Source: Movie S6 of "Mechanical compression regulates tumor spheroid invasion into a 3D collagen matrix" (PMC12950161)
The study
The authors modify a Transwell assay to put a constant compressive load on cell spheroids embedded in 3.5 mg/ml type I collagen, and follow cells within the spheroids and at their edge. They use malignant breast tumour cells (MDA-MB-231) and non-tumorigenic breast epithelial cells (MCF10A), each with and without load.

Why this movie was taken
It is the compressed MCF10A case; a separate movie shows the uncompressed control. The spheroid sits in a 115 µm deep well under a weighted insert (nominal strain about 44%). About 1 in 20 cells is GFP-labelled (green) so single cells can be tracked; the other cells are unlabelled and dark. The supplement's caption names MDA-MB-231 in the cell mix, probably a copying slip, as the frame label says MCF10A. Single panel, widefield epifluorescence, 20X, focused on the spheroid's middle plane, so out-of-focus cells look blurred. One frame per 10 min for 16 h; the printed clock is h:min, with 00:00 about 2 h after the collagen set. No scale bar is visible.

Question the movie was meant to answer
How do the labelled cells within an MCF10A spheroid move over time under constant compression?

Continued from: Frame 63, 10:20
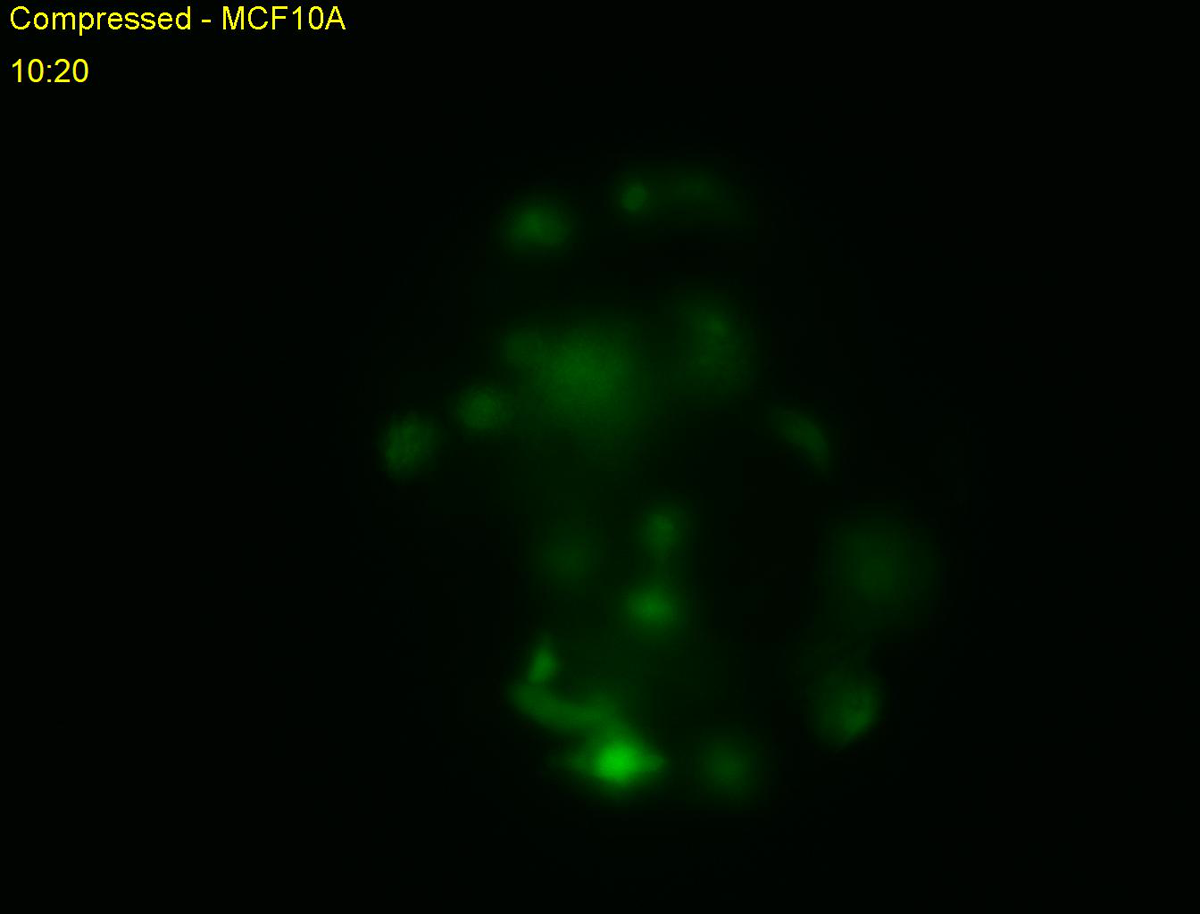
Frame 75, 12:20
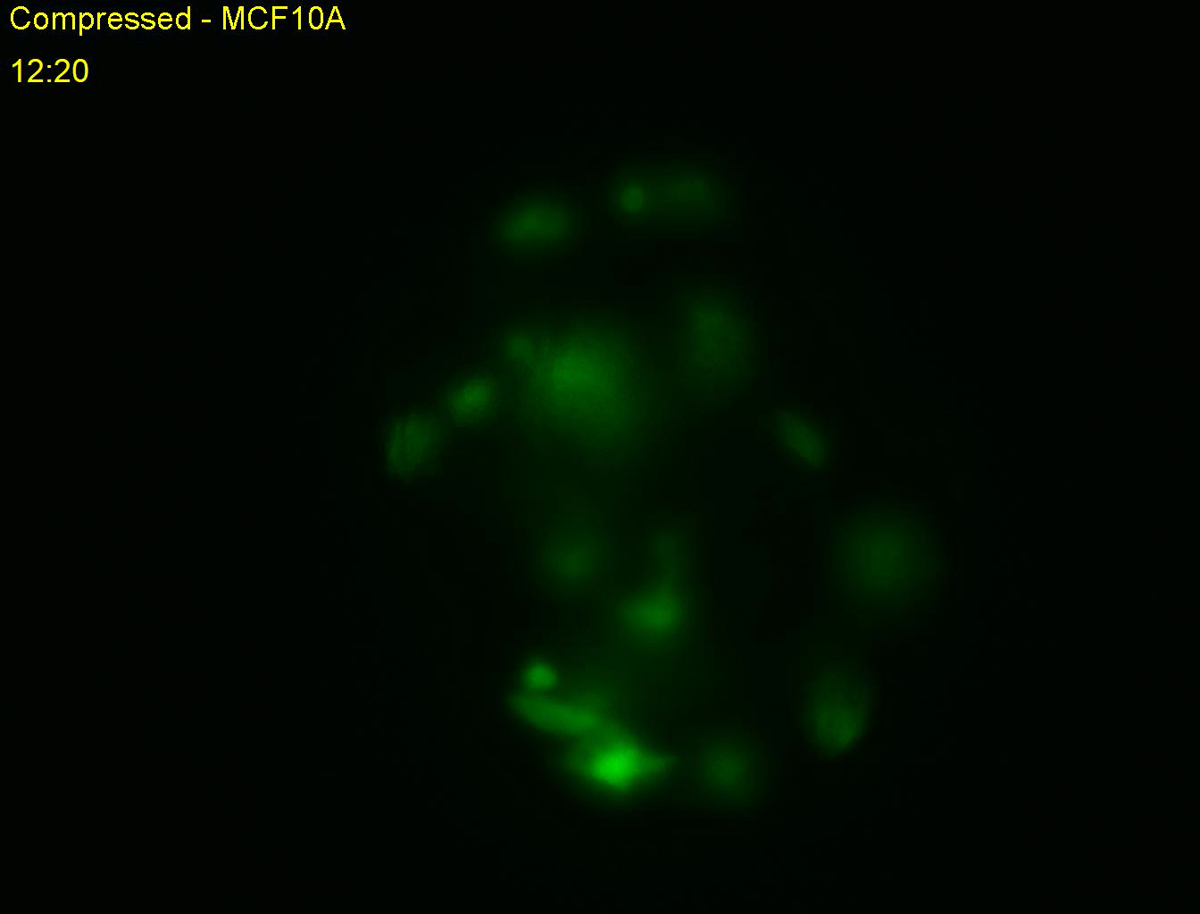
The labelled cells are drawing in their extensions while keeping their places in the spheroid. In the suspected pair, the bridge becomes a continuous stalk by about 11:00 and its far body shrinks to a small knob, which persists to 12:10 and is gone ten minutes later, leaving a shorter, dimmer stalk on a broader near body. One cell pulling a trailing process and its cytoplasmic GFP into its main body, probably by actomyosin contraction, would explain this sequence, with the sudden end suggesting release of the tip's last attachment. It reverses my slight preference for two cells, although one of two cells sinking out of focus could look similar.

Near the pole, the stub rounds into a compact body and a dark gap separates it from the straightening arm, strengthening the case for a separate cell. The thin crescent on the flank thickens into a shorter lens, so its spreading was not lasting. A small interior cell edges toward its labelled neighbour at the opposite rim, a modest relative shift without visible neighbour exchange. Behind it, a still smaller body becomes distinct from the large central signal. No labelled cell invades.

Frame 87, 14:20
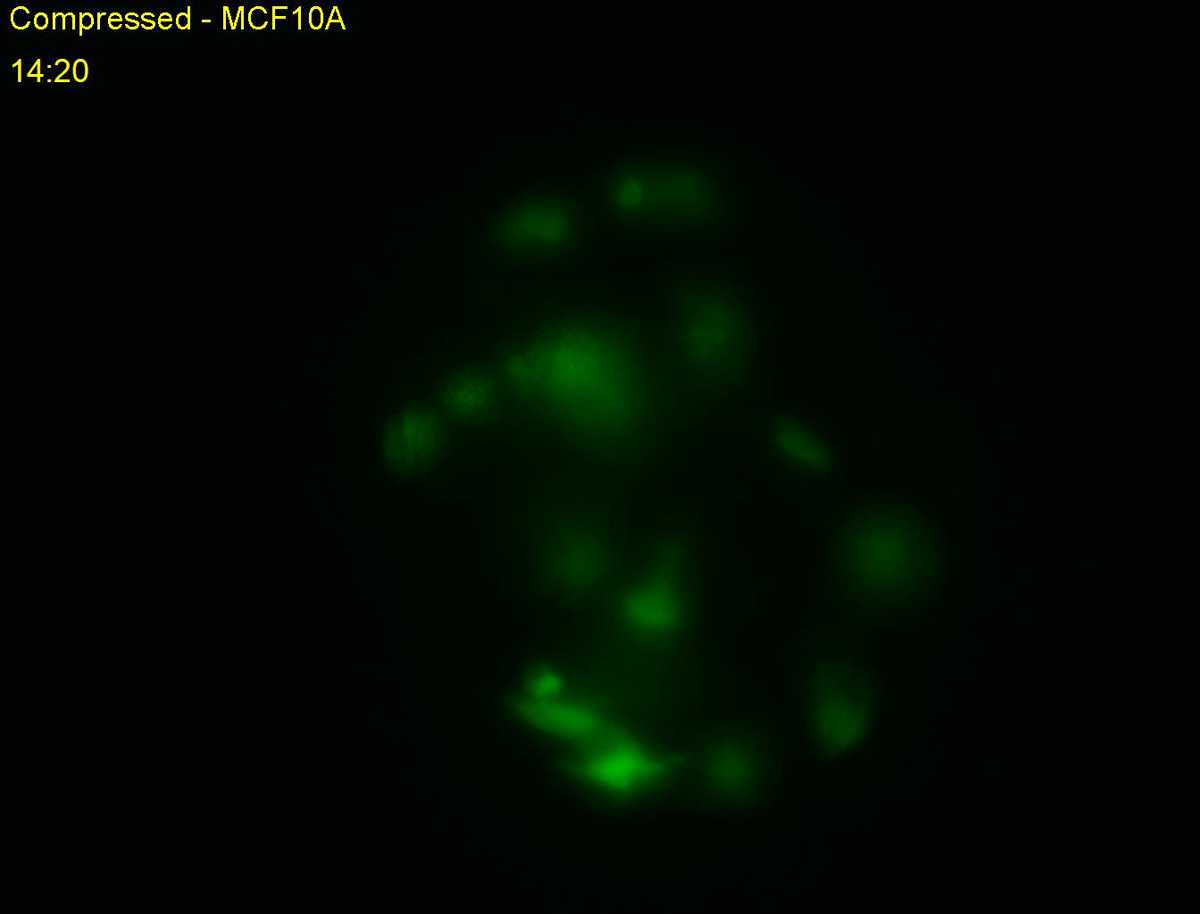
The spheroid is in a quiet phase: over two hours its cells adjust shape within nearly fixed territories, still the behaviour of a cohesive epithelium under load. In the suspected pair, the faint remnant of the far end disappears and the stalk becomes a diffuse taper on a compact body. This further supports one cell drawing cytoplasm into its main body, although the taper shows that retraction is incomplete and a second cell lost from focus remains possible.

Near the pole, the bright cell's rounded peak dims and broadens into a spindle with pointed ends, probably because its body relaxes and flattens. Its total signal falls less than its peak and other labelled cells do not dim alike, so bleaching explains little of it. The small body beside it becomes irregular by 14:20 and its gap from the arm narrows, so any separation is not steadily increasing.

The small body that recently separated from the large central signal slips along that signal toward the interior cell while the spheroid as a whole stays still, a limited local movement. The interior cell's earlier approach to the rim does not continue. No labelled cell invades.

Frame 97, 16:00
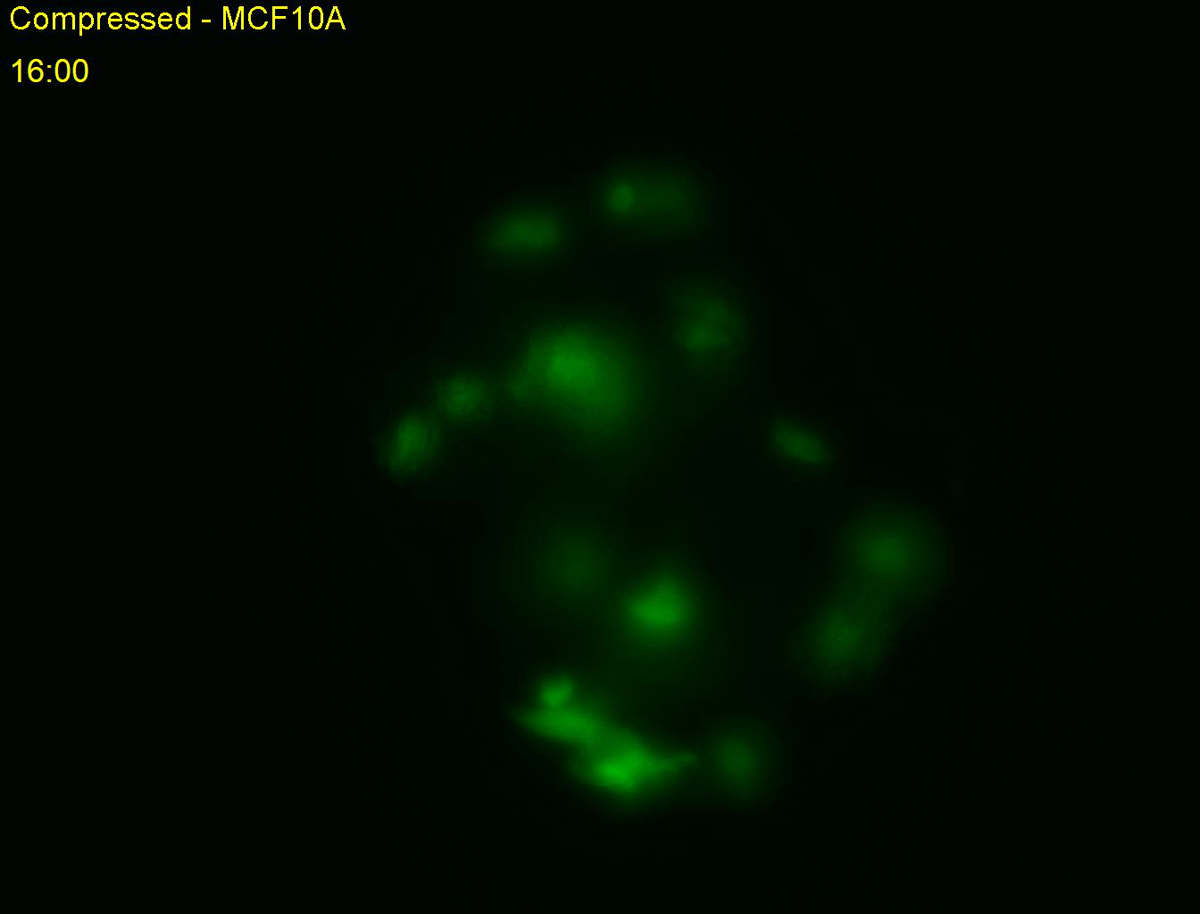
One rim cell breaks from the pattern of nearly fixed territories and shifts slightly more than its own length along the spheroid edge within twenty minutes. This is the compact body that condensed out of the hazy flank signal hours earlier, and it now moves back toward that round hazy neighbour. It only creeps until 15:30. By 15:40 it has stretched toward the neighbour as a faint haze while its far end stays put, and by 15:50 the far end is empty and a blurred body lies almost against the neighbour, where it stays to 16:00. The sequence fits a migration step, probably actin-driven extension followed by adhesion release and actomyosin contraction of the rear. The blurring implies a change in depth too. The combined GFP signal of the two bodies does not fall, which argues against rupture of one cell, though a replacement in focus by another cell remains possible.

In the suspected pair, the taper is nearly gone and the body is rounder and brighter, consistent with one cell finishing its retraction. It gains more signal than the taper held, so a change in depth probably contributes. The other labelled cells keep their order, and none invades, so load has not abolished local motility in this spheroid.

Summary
The compressed MCF10A spheroid behaves as a cohesive epithelium whose labelled cells mostly remodel their shape rather than change place. Junctions probably hold neighbours together while actomyosin and actin reshape each cell; none of these molecules was imaged. Early on (00:00 to 02:30) cells round, lengthen and shift together, largely as gel settling or drift would produce; more than half of the movie's shared shift falls in the first 80 minutes. The labelled order then holds, and processes extend and retract reversibly. The clearest interior movement is a bright cell body in the suspected daughter pair, which travels about two body lengths between 02:30 and 12:20, fastest near 05:10 to 06:20, and loses the remnant behind it. Rim cells are livelier: a thin lens dims and disappears by 08:20, leaving a small body behind it that lasts to the end, while a flank cell extends a pointed process from about 07:30 to 08:40 and the body beside it is lost between 09:20 and 09:40. Between 15:30 and 15:50 one rim cell moves slightly more than its own length along the edge. No labelled cell clearly invades the collagen.

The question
The movie answers it partly. Under constant compression, most labelled cells fluctuate within stable territories, with no sustained flow, in-plane rotation or invasion; comparing 02:30, 06:20, 12:20 and 16:00 shows the flank, central and pole cells in nearly the same arrangement. The exceptions are the travelling interior body, a small interior cell that edges toward its rim neighbour between 06:20 and 12:20, and the rim step at 15:30 to 15:50. One focal plane hides vertical movement and leaves some identities uncertain. In the uncompressed companion movie, labelled MCF10A cells also keep their order without invading, and their pattern changes no more than here, if anything less in the first three hours. With one spheroid each, and different depth and drift, this gives no evidence that load restrains the cells.

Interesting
First, the two wedge-shaped bodies of 00:00 become a tapered body at 12:20 and one rounded body at 16:00, after the bright body has moved through the place of the dimmer one. This could be one cell moving its body along a long process and then retracting its tail, or two cells with one leaving focus. My confidence in one cell is moderate to low. A nuclear label with confocal stacks would decide, and blebbistatin would test whether myosin drives it.

Second, the rim lens dims over about two hours, extends a process that becomes a short-lived spot, and vanishes between 08:10 and 08:20 while its neighbours keep their brightness; the inner flank body goes about an hour later. Local rupture or death, detachment or a depth change could explain these; the disappearances are certain, the cause is not. A membrane-impermeant DNA dye and caspase reporter, in loaded and control spheroids, would separate these.

Third, the late rim step runs along the boundary, not outward, suggesting the edge may guide motility without invasion. One event, with blurring, gives low confidence. Denser labelling, volumetric tracking, and integrin or E-cadherin blocking would test it.

